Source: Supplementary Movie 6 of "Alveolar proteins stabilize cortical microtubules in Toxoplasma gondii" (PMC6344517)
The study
The authors work on Toxoplasma gondii, a single-celled parasite that grows inside host cells, within vacuoles. They ask what GAPM1a, a membrane protein of the flattened sacs (alveoli) under the parasite surface, does. GAPM1a is fused to mNeonGreen and an auxin-inducible degron (GAPM1a-AID), so that adding the plant hormone IAA causes its degradation.

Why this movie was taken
It is the depleted condition in a set of three egress films; the others show the parental strain and untreated GAPM1a-AID. Human foreskin fibroblasts infected with GAPM1a-AID parasites were kept in IAA for 18 h, then given 500 µM zaprinast, a compound used to trigger egress (parasites leaving the host cell). Live imaging at 37 °C, single panel: greyscale transmitted light with some green; the green is probably mNeonGreen on GAPM1a, but this is not stated for the movie. The printed clock runs from 0 to 134 s over 135 frames, about 1 s apart. When zaprinast was added relative to 0 s is not stated. Scale bar probably 10 µm, as in the matching figure.

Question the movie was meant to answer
How do parasites treated with IAA for 18 h, and the host cells containing them, respond to zaprinast?

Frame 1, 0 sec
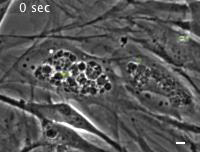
Fibroblasts here host Toxoplasma, which divides inside a parasitophorous vacuole. Each parasite normally keeps a crescent shape through its pellicle: plasma membrane, flattened alveoli and, beneath them, a basket of subpellicular microtubules. GAPM proteins span the alveolar membranes and probably help tie them to those microtubules. Zaprinast inhibits phosphodiesterases, and in other work the resulting cGMP rise activates protein kinase G and calcium release. Micronemes then secrete, the perforin PLP1 permeabilises the vacuole membrane, and an actomyosin motor anchored in the alveoli drives the parasite out. The film tests whether parasites can complete that sequence after 18 h of GAPM1a degradation.

At clock 0 the parasites are still inside their hosts, and they look misshapen. One fibroblast holds a crowded mass of rounded bodies of very unequal size, some with granular contents, instead of neat rosettes of crescents; a neighbour holds smaller, granular bodies beside its nucleus. This fits pellicle collapse and perhaps failed division, though individual parasites and vacuole borders cannot be resolved. Signal is confined to a few patches, consistent with GAPM1a loss if it is mNeonGreen, but residual protein or autofluorescence could produce them. Both hosts remain flat and spread, so neither shows lysis yet.

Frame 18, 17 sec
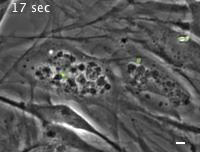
Over these 17 s the parasites stay inside both fibroblasts: none glides out or visibly changes place, and both hosts remain spread with their edges intact. Activation may already be under way, since cGMP and calcium signalling and early microneme secretion would not show in transmitted light. With the time of zaprinast addition unknown, this stillness cannot yet be called a failure to egress.

The bodies in the crowded host lose their crisp bright borders, while those in the neighbour look rounder and coarser. Vacuole permeabilisation or parasite swelling could do this, but nuclei and granules in surrounding fibroblasts blur over the same seconds, so a focus shift is the likelier cause. The signal beside the far fibroblast's edge also sharpens into an outlined, elongated shape, hinting at material around a body's periphery. That could be residual GAPM1a in a parasite pellicle, although autofluorescent debris remains possible.

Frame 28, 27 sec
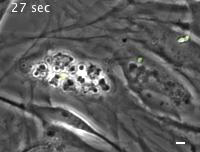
The crowded host's parasites now respond to zaprinast, probably because their vacuoles and then their host are being permeabilised, but none leaves. From about 18 to 20 s the mass starts to turn phase-bright, first between a few bodies near its centre, and by 27 s through nearly all of it. The bodies that can be followed keep their places to within about 3 µm, if the scale bar is right, so they are not moving apart. The material around them is changing instead, as it would if vacuole contents, host cytosol and outside medium exchange. The large round granular body resolves into dark lobes, as expected of a vacuole or parasite cluster losing its boundary. In the matching films of parental and untreated parasites, the same switch from dark to bright comes just before departure or with it.

Host contraction that thickens the cell could also raise phase contrast. Focus is still drifting, but the neighbour's bodies fade over the same seconds, so drift alone is unlikely. If the membranes have been breached, the deformed parasites may lack effective motility, though it is too early to say.

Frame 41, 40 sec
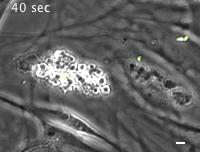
The crowded host's parasites continue to turn phase-bright where they lie, without leaving. By 40 s much of the mass is rounded, bright-rimmed units, yet two spheres at the end nearest the neighbour keep the same spacing they had at 0 s, so they are being revealed rather than driven apart. Loss of the vacuole boundary and of surrounding host cytosol fits this, whereas directed motility should carry bodies beyond the mass. At the opposite end, where small dark inclusions were already visible at 0 s, a compartment gains a sharp outline from about 30 s. It is probably the host nucleus with its nucleoli, becoming conspicuous as cytosol is lost; hosts in the matching untreated film also show distinct nuclei after their parasites brighten.

The neighbour begins a similar change at about 35 s, some 15 s later. Its parasites resolve into darker, distinct clumps and the far cluster gains a bright outline by 40 s, perhaps a vacuole being permeabilised. Focus contributes, since fibroblasts below change contrast too. Neighbouring vacuoles in the untreated film also respond seconds to tens of seconds apart, so the lag need not come from GAPM1a loss.

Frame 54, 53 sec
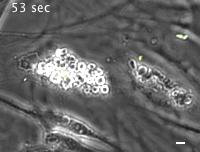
The neighbour's parasites carry on with the change they began at about 35 s, again without leaving. The rounder body near the end facing the crowded host has a bright rim by about 43 s, the pointed body beyond it follows by 46 to 49 s, and by 53 s the far cluster shows separate outlined bodies. A delayed permeabilisation of the vacuole or host could do this, each vacuole reaching its threshold separately. Focus remains a rival because fibroblasts below change contrast too, but the parasites brighten steadily over many seconds while much of the field barely changes.

The crowded host's parasites brighten only a little further and keep the same neighbours and positions. That fits activation without productive gliding, perhaps because collapsed pellicles give the motor poor anchorage. In other work, removing myosins A, B and C together also blocks egress completely (PMC3954763), so a motor that cannot pull is a plausible cause, though motility is not measured here. The compartment at that host's far end now has a sharp, angular border with dark inclusions, strengthening its reading as a host nucleus exposed by cytoplasmic loss.

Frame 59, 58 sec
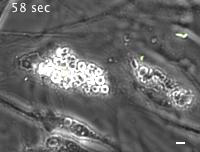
The neighbour's parasites continue to brighten, still inside their host. Over these 5 s the far cluster gains bright rims around and between its bodies, and the rounded body at the opposite end brightens, while the dark elongated one beside it stays put. Progressive permeabilisation, with host cytosol diluting around the parasites, could raise their contrast this way, though no membrane or permeability marker tests it.

The crowded host's parasites are close to a plateau: the same rounded bodies keep the same neighbours and none crosses the edge of the mass. By the equivalent stage in the untreated film, about 40 s after brightening, many separate crescents have moved out from the largest group, so staying put here favours a motility or shape defect over mere delay, without proving it.

Fibroblasts below may be infected too. The dark round body beside one nucleus gains a bright rim, and a second dark round body, in the next cell down, becomes ringed. Both were already there at 0 s, so they are probably small vacuoles or swollen parasites now going through the same change, although focus also contributes.

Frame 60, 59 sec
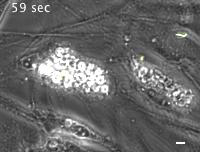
The parasites do not visibly respond further in this second. Fibres, granules and nuclei across the whole field change contrast at once, so this is probably an abrupt focus shift, and it is informative mainly for what stays put. In the crowded host, the rounded parasites keep their neighbours and the mass keeps its outline, while many bright rings fill in. The neighbour's parasites also hold position, although the dark elongated one loses its outline.

The fine look of single rims therefore depends on focal plane, but the overall brightness of the crowded mass hardly changes across the shift. Its brightening built up over the preceding 40 s, so focus does not explain it away, and permeabilisation remains the better reading. Inside that host's nucleus the inclusions now appear as bright dots, as nucleoli would when focus changes.

In the fibroblast below, a dark oval with two bright dots is probably its nucleus, leaving the round body beside it as the possible vacuole or swollen parasite. Fine fibres, probably stress fibres, cross the surrounding cells, which remain spread.

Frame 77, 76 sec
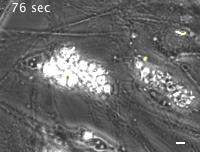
The fibroblast below the crowded host is now retracting, while the parasites in both main hosts stay put. Its nucleus and adjoining round body slide together away from the crowded host by about 22 µm, if the scale bar is right, fastest at roughly 2 µm/s between about 68 and 71 s, and its edge withdraws, widening the smooth gap between the cells. Nearby hosts shift about 5 µm or less, so drift does not explain this. Actomyosin contraction or lost adhesion would move a cell this quickly; zaprinast acting on the host, damage from parasites inside it, or pull from neighbours could trigger it.

The round body fills from a ring to solid brightness by about 65 s, before most of the retraction. Parasites in the other hosts went from dark to bright in the same way, so this cell was probably breached by its own parasites and is collapsing afterwards, but no marker shows the breach and focus could contribute.

The crowded mass is pulled a few micrometres toward the neighbour, its far end more than its near end, so it is being carried and slightly compressed rather than gliding. In the neighbour, the two bodies facing the crowded host swell in brightness yet remain grouped. More than a minute into the recording, still no parasite has visibly left.

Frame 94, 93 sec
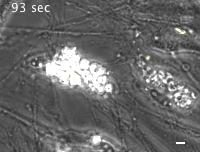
One body in the neighbour vanishes abruptly. Between 76 and 77 s the round body second from the end facing the crowded host, about 9 µm across if the scale bar is right, disappears within a single frame, leaving a faint remnant while the bodies around it do not change. Focus cannot act so locally. The likeliest reading is that a swollen parasite or small vacuole burst, perhaps because a parasite without a supporting pellicle cannot withstand exposure to host cytosol or medium; a sudden jump out of the focal plane is possible, but nothing is seen travelling away. The body beside it fades more slowly, over the next several seconds, which could be gradual lysis or focus. At the neighbour's opposite end, an elongated body becomes distinct at the cluster's edge from about 82 s but does not travel on.

The fibroblast below is still retracting, carrying its nucleus and round body about another 10 µm while slowing from roughly 1 to 0.5 µm/s. Fibres between it and the crowded host straighten, as strands under tension would. The crowded host's presumed nucleus and parasite mass shift a little together toward the neighbour, so this is probably passive transport, and its rounded parasites keep their order. No parasite is seen gliding out by 93 s, favouring blocked egress over a slight delay.

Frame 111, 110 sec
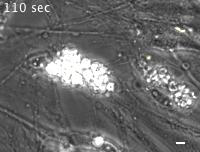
The fibroblast below the crowded host has nearly stopped retracting. Its bright round body moves only about 3 µm farther away in these 17 s, if the scale bar is right, after roughly 10 µm in the previous 17 s. Strands still span the gap between the two cells, so contraction may now be balanced by remaining adhesions, though the force could also simply be fading.

The crowded host's parasites and presumed nucleus shift slightly together toward the neighbour. The rounded parasites keep their order, including the sphere at the leading end, so their host is probably carrying them. A faint ring emerges beside this mass from about 102 s; it could be a host bleb or a vesicle coming into focus, and nothing shows it to be a departing parasite.

In the neighbour, the host nucleus seen as a smooth oval at 0 s is now a dark, sharply outlined compartment with inclusions, as in the crowded host, which fits loss of host cytosol there too. The remaining parasites show clearer rounded outlines in the same two groups, and nothing reappears where the round body vanished. With no exit by 110 s, the brightened parasites still show no productive motility.

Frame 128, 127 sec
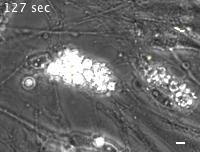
The parasites in both main hosts still do not leave, and the one fast-moving object here is not an egressing parasite from either of them. A round body enters the field by about 121 s and travels toward the crowded host's presumed nucleus at roughly 5 µm/s, if the scale bar is right. It comes from outside the view and moves toward that host, not away from it. Its concentric rings suggest it lies above the focused cell layer, so it is probably a detached cell, rounded parasite or debris carried by fluid flow; its identity and true size cannot be read while defocused.

The fibroblast below has essentially stopped retracting, its bright round body moving only about 1 µm, with strands still spanning the gap. The crowded host's parasites and presumed nucleus creep slightly toward the neighbour together, consistent with residual host tension. With neighbours still in order at 127 s, the parasites have changed their surroundings without dispersing, though later exit cannot be excluded.

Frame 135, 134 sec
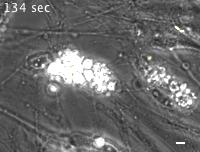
The parasites in both main hosts end the recording still inside, with the rounded bodies of the crowded mass in the same order and the neighbour's two groups in place. The round object passes the presumed host nucleus and moves along the flank of the mass, covering about 28 µm in 7 s and slowing from roughly 5 to 2–3 µm/s, if the scale bar is right. Its rings stay defocused and become uneven, so it probably drifts or tumbles above the cells. Slowing near the thick infected host could reflect weaker flow or glancing contact. Gliding Toxoplasma can reach a few µm/s in other work, so speed alone does not exclude a parasite from elsewhere.

The fibroblast below no longer retracts measurably. Over 134 s, GAPM1a-depleted parasites brighten as egressing controls do but do not disperse, consistent with activation and probable membrane permeabilisation followed by failed motility from collapsed pellicles. In the matching parental and untreated films many crescent-shaped parasites are scattered around their hosts within about 30 s of brightening. Without a secretion or permeability readout, however, incomplete secretion or slower egress remains possible.

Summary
Toxoplasma normally leaves a host when signalling through cGMP and calcium triggers microneme secretion, membrane permeabilisation and gliding. The gliding motor is anchored in the alveoli, which GAPM1a probably helps join to the subpellicular microtubules; in other work, disrupting some GAPM genes makes parasites lose their structure (PMC4742064). After 18 h in IAA, the parasites already look abnormal at 0 s: rounded, unequal bodies replace rosettes of crescents. In the crowded host, the mass turns phase-bright from about 18 to 20 s, and by 40 s it is rounded, bright-rimmed units beside a newly sharp, probable host nucleus, yet the bodies hardly move. The neighbour's parasites follow from about 35 s, and round bodies in fibroblasts below brighten from about 50 to 65 s. Permeabilisation of vacuoles and hosts explains this best. Focus drifts and shifts abruptly at 59 s, but the crowded mass's overall brightness hardly changes then. A fibroblast below retracts between about 59 and 110 s, and the infected hosts carry their parasites along a little. At 76 to 77 s one round body in the neighbour vanishes within a second, probably by bursting. At 134 s both parasite groups remain in place.

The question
The movie answers most of this. The parasites in these two hosts respond to zaprinast but do not disperse: both groups keep their places at 0, 40, 59, 93 and 134 s, and the object passing at 121–134 s enters from outside the view. The response looks like the one in the two matching control films, where parasites turn bright at about 12 to 23 s and many are then scattered around their hosts within about 30 s, although one small untreated group stays clustered to the end. The comparison points to failure after activation, at the stage of motility, rather than failure to sense zaprinast. Membrane breach is inferred from contrast, and with no secretion readout and an unknown time of addition, incomplete secretion or slow egress cannot be excluded.

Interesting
The two hosts' parasites respond about 15 s apart, which could mean that each vacuole reaches its permeabilisation threshold independently. Vacuoles in the untreated film are also staggered, so this is probably not caused by GAPM1a loss. A secreted vacuolar fluorescent protein, a cytosolic host dye and a parasite calcium sensor, imaged in z-stacks over many vacuoles, would test it.

The neighbour's round body disappears between two consecutive frames while its surroundings do not change. I am confident of the loss but not its cause: a burst swollen parasite, a burst vacuole or a jump out of focus are possible. A parasite cytosolic marker with a dye excluded by intact membranes, in z-stacks, would show whether unsupported parasites lyse on exposure.

The fibroblast below the crowded host retracts more than 30 µm in all, if the scale bar is right, after the round body inside it turns bright, while strands to its neighbour straighten. I am confident of the retraction but not its cause: breach by its own parasites, zaprinast acting on the host or tension are possible. Uninfected cells with zaprinast, vehicle controls and myosin inhibition would separate these.

